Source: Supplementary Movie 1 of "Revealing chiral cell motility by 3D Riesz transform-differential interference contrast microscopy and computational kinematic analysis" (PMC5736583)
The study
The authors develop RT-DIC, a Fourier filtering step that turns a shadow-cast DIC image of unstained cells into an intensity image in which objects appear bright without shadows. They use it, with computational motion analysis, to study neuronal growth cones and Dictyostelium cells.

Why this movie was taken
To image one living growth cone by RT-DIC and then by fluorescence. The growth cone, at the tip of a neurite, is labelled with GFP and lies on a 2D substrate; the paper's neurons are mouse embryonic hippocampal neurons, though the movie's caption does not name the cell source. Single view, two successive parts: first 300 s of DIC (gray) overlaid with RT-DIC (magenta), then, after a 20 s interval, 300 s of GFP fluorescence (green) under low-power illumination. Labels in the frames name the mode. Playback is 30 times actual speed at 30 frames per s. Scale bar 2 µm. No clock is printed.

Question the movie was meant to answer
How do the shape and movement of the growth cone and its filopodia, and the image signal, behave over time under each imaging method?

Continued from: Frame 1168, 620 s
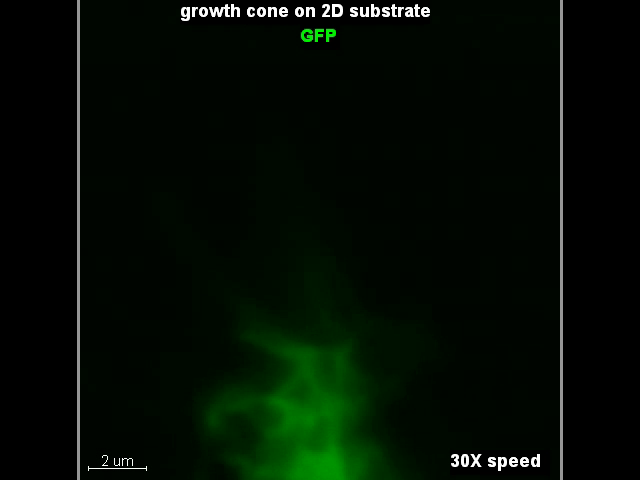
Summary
A growth cone explores with filopodia, and its position depends on the balance between actin polymerization, rearward actin flow, myosin II tension and adhesion. In the RT-DIC part (0–333 s), this growth cone remodelled its periphery continually without clear net advance. Its distal filopodia collapsed by about 134 s, fanned out again by 151 s, gathered into a bundle by 169 s, folded inward by 276 s and reached out again by 319 s. Opposite flanks often behaved differently, suggesting local control. Many shape changes outpaced tip polymerization, so pivoting, buckling, zippering or focus changes probably contributed. Filopodia of other cells rotate and buckle through twist in their actin core (PMC8960877), which may drive some of the swinging.

In the GFP part (from 335 s), a distal veil reached slightly further until 348 s, then part drew back while the rest condensed into a lobe by 413 s. The whole growth cone then retracted at about 0.03–0.04 µm/s, slowing to about 0.02 µm/s in the last 45 s, until the movie ended at 667 s. Protrusion never stopped: a filopodium about 4 µm long stood out distally at 635–655 s. Neurite tension overcoming weak adhesion is my best explanation, but neither force nor adhesion was measured.

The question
The movie answers this partly. Shape and movement are clear: RT-DIC shows rapid rearrangement of filopodia (0, 169 and 255 s), and GFP shows a spread growth cone at 335 s that had largely withdrawn by 620 s. The RT-DIC signal shows no progressive loss, but it varies locally with orientation, thickness and focus, and emphasizes edges and folds. GFP reveals a filled core joined to the neurite, but thin filopodia are faint. Total GFP falls by about 60% by 577 s, probably through bleaching, with defocus and material leaving the view contributing. Because the methods were used successively on one growth cone, this movie alone cannot attribute behavioural differences to the imaging.

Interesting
First, local remodelling gave way to sustained whole-cone retraction during fluorescence. It is not simply field drift, since a flank spot stayed nearly still while the core moved (507–523 s). The authors report that filopodia were soon disorganized and collapsed after the switch to fluorescence, and strong blue light slows other motile cells (PMC8718804), but spontaneous retraction remains possible. Reversing the imaging order, varying the light dose and following unexposed growth cones for equally long would test it.

Second, filopodia seemed to merge into bundles and separate again (142–150, 157–169, 199–230 and 237–244 s). Zippering could let the growth cone reorganize existing actin rather than build new filaments. I am moderately confident of the merging, less so of the mechanism, because overlap and focus could mimic it. Fast volumetric actin imaging, with and without reduced fascin, would help.

Third, a core mound brightened by about 30% from 450 to 490 s while the lobe's GFP dimmed, then spread by 574 s. Labelled cytoplasm or membrane probably piled up during retraction. Confidence is moderate, since refocusing could contribute. Z-stacks with separate membrane and volume markers could distinguish these, and blebbistatin would test whether myosin II drives it.

